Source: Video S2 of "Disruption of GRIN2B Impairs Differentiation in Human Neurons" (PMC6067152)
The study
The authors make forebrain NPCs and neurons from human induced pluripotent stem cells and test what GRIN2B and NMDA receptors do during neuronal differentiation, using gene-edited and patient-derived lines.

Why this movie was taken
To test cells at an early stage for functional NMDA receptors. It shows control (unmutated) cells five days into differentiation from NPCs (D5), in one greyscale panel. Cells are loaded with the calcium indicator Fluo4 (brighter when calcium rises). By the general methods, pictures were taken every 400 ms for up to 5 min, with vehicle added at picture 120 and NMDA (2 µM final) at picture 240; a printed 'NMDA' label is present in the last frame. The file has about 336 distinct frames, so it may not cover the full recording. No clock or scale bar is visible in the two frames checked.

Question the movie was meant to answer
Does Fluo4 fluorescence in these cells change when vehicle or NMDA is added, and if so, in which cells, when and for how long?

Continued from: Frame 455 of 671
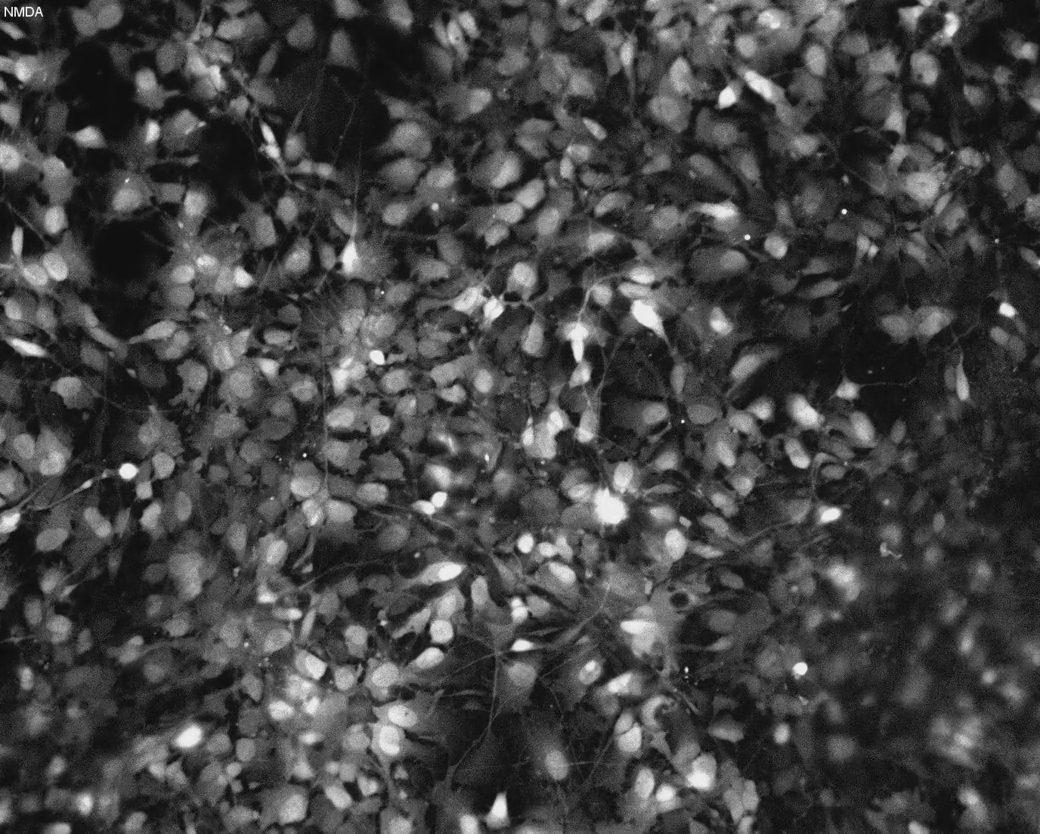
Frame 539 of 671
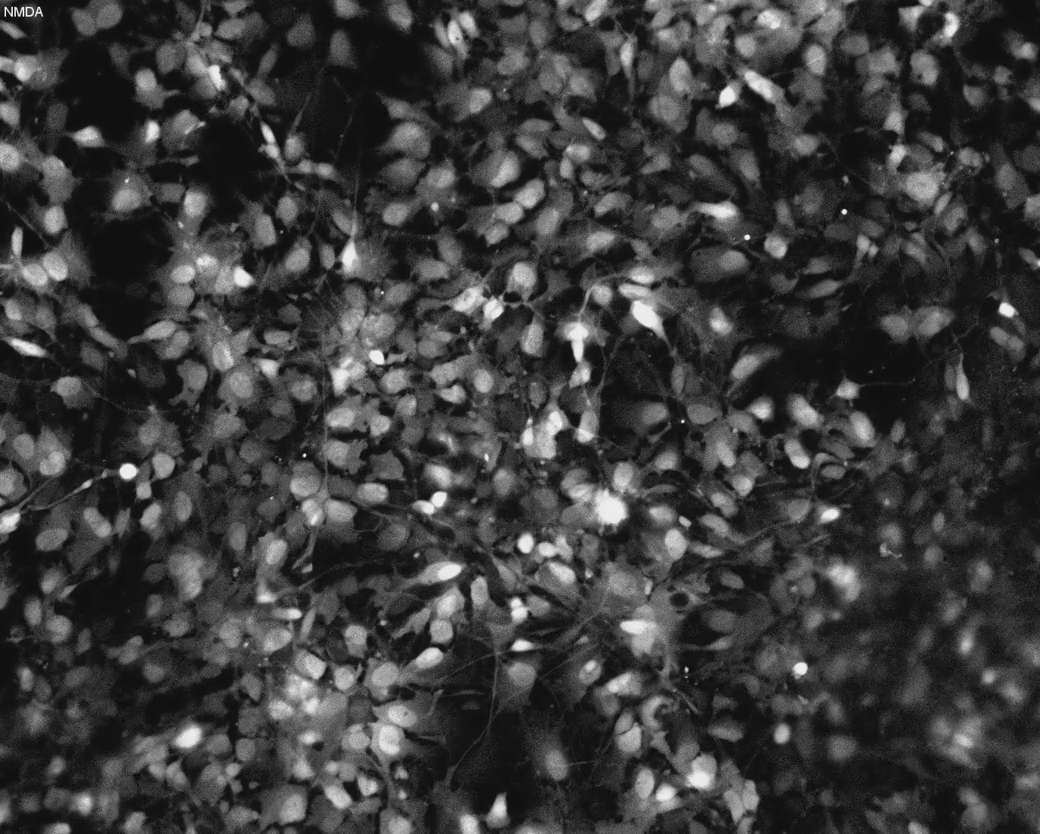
The culture settles onto a high calcium plateau by about 2 min after the "NMDA" label. The typical cell body stays at nearly twice its level before vehicle through these 34 s or so, and abrupt transients have stopped. Several cells finish their second rise: a cell at the lower edge and the compact neighbour of the bright attached cell lose part of their signal over tens of seconds. One cell in the upper right moves the other way, climbing gradually by about half.

The tapered cell with a short process in the lower centre stays bright. So does the upper tapered cell, but it sits at the top of the display range, so its steadiness cannot be read. If NMDA is still present, partly desensitized receptors could be admitting calcium about as fast as pumps remove it; lasting depolarization or store-operated entry could do the same.

The slow gain seen in compact cells does not continue, and the gaps go on darkening, so bleaching or falling background light may contribute to mild shared fading. The plateau adds little evidence for NMDA receptors themselves.

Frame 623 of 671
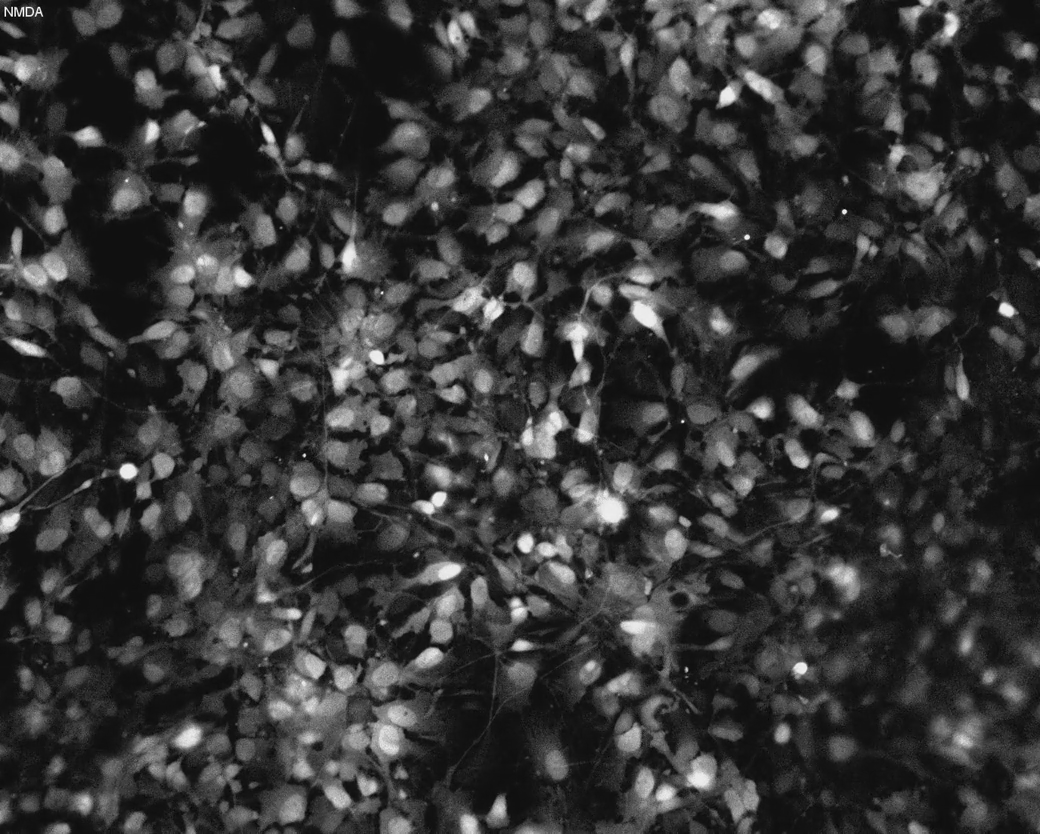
The young cells remain on a calcium plateau about 2.5 min after the "NMDA" label, slowly declining as a group by about 5% over this further 34 s or so. The fall is uneven: the small cell with the horizontal process loses about a sixth of its Fluo4 signal, the tapered cell in the lower centre somewhat less, and a small cell in the lower left nearly half, while a cell at the left edge gains a little. Unequal falls suggest that some cells are slowly clearing calcium; bleaching would lower all of them together and probably adds to the shared part.

With the previous interval, this makes over a minute with almost none of the abrupt transients seen before and soon after NMDA. Lasting depolarization that inactivates voltage-gated channels, or partly emptied calcium stores, could quiet such cycling, but so could light exposure. The quiet therefore cannot be credited to NMDA.

Visible neurites stay continuous and cell bodies keep their shape, so sustained calcium has caused no obvious injury. The case for functional receptors still rests mainly on the early, selective rises.

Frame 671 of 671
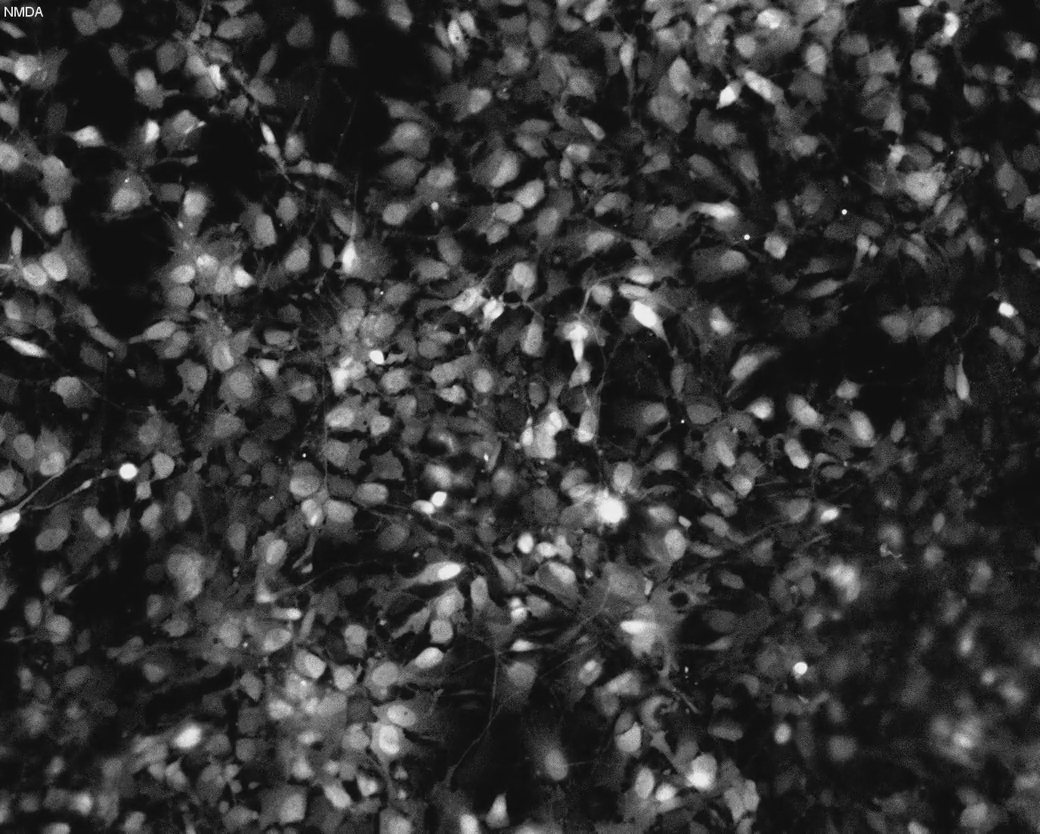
The young cells end the recording on the same raised plateau, nearly 3 min after the "NMDA" label, with no coordinated rise or recovery in this last 19 s or so. The typical cell body is still about 1.75 times as bright as before vehicle. The tapered cell in the lower centre declines a little further, the spindle-shaped cell at the left edge with its long processes gains slightly, and a small cell at the lower right edge brightens by about half, so individual calcium changes have become rare but have not stopped.

If NMDA remains in the dish, partly desensitized receptors could still balance pumping in many cells. Without washout, a blocker or a calcium calibration, though, the movie cannot tell that from lasting depolarization or failing clearance.

Overall, vehicle coincided with rises in only a few cells and neurites, whereas the "NMDA" label coincided with selective rises in many more, then repeated rises and a slow gain across most of the culture. That favours functional NMDA receptors in a subset of day-5 cells; the slow, general gain could be indirect, and without an antagonist neither is proven.

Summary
These day-5 human forebrain cells are a mixture of compact, possibly progenitor-like cells and young neurons with thin processes. They hold cytosolic calcium low by pumping and store uptake, and raise it through channel opening or store release. During the baseline (0–48 s), scattered cells raised and cleared calcium independently over seconds to tens of seconds. At the "Vehicle" label (frame 119, about 48 s), a few cells and neurites lit up within 1–6 s, but no shared response followed and asynchronous activity continued.

At the "NMDA" label (frame 241, about 96 s), a scattered subset, often tapered cells with processes, brightened almost at once, and more joined over roughly 7 s. About two thirds of the strong responders had lost more than half of their gain by 19 s and nearly all by 28 s, and many then rose a second time. Meanwhile most of the culture gained calcium signal slowly, reaching nearly twice its pre-vehicle level by about 85–100 s after the label, and held a slowly declining plateau to about 268 s. Agonist-driven entry, partial receptor desensitization, voltage-gated channels and pumping could explain this, but none was tested separately.

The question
Fluo4 changes clearly after NMDA, but the receptor is not isolated. Of about 710 sampled cell-body positions, at most 7 stood well above their pre-vehicle level at the times checked from frame 121 to 239, against 83 at frame 241 and 102 at frame 259. Gaps brightened at both additions, but cell outlines and debris kept their sharpness, so focus does not explain the selective rises. At frame 455, about three quarters of cells were clearly brighter while the gaps were back near their pre-vehicle level, so background light does not explain the late gain. The dark gaps at frame 239 lie at the display's black floor, so baseline frames before vehicle make the safer comparison.

The companion movies help. In undifferentiated progenitors few cells rise in the first 8 s of NMDA, and a broad slow rise begins only about 70 s later. In day-21 control neurons most cells rise within 8 s. The early response thus grows with differentiation across these three recordings, with day 5 in between, whereas the late gain also occurs in progenitors and may be indirect. Functional NMDA receptors are often reported only after long maturation in human stem-cell-derived cultures (PMC8661903), so a day-5 response would be early. One caution is that the upper tapered cell, the most persistent responder, was already bright and cycling before NMDA and later reached the top of the display range. Functional receptors in some cells are likely but unproven without a blocker.

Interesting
1. Unstimulated cells showed slow, unsynchronized calcium transients (frames 1–239), some confined largely to neurites, and a few onsets coincided with vehicle. Store release, voltage-gated entry or mechanically triggered ATP release could contribute. I am confident they occur but unsure of their source. Thapsigargin, calcium-free medium, channel and purinergic blockers and AP5 would separate the sources.

2. The clearest early responders often had tapered bodies and processes, and many responded twice, 20–80 s apart. NMDA responsiveness may develop with excitability and neuronal shape, and the second rises may reflect recovery from desensitization or renewed depolarization. Confidence is moderate for the repeats and lower for the link to shape. Staining the same cells for SOX2, doublecortin and TUBB3, with AP5, ifenprodil and calcium-channel blockers during imaging, would test this and any GluN2B role.

3. Most cells, compact ones included, gained signal slowly, then abrupt transients became scarce. Low-density receptors, neighbours' released ATP or glutamate, or lasting depolarization could contribute. Confidence that calcium rose is fairly high; confidence in the cause is low. A vehicle-only recording of equal length, a ratiometric indicator, purinergic blockers and NMDA washout would help.

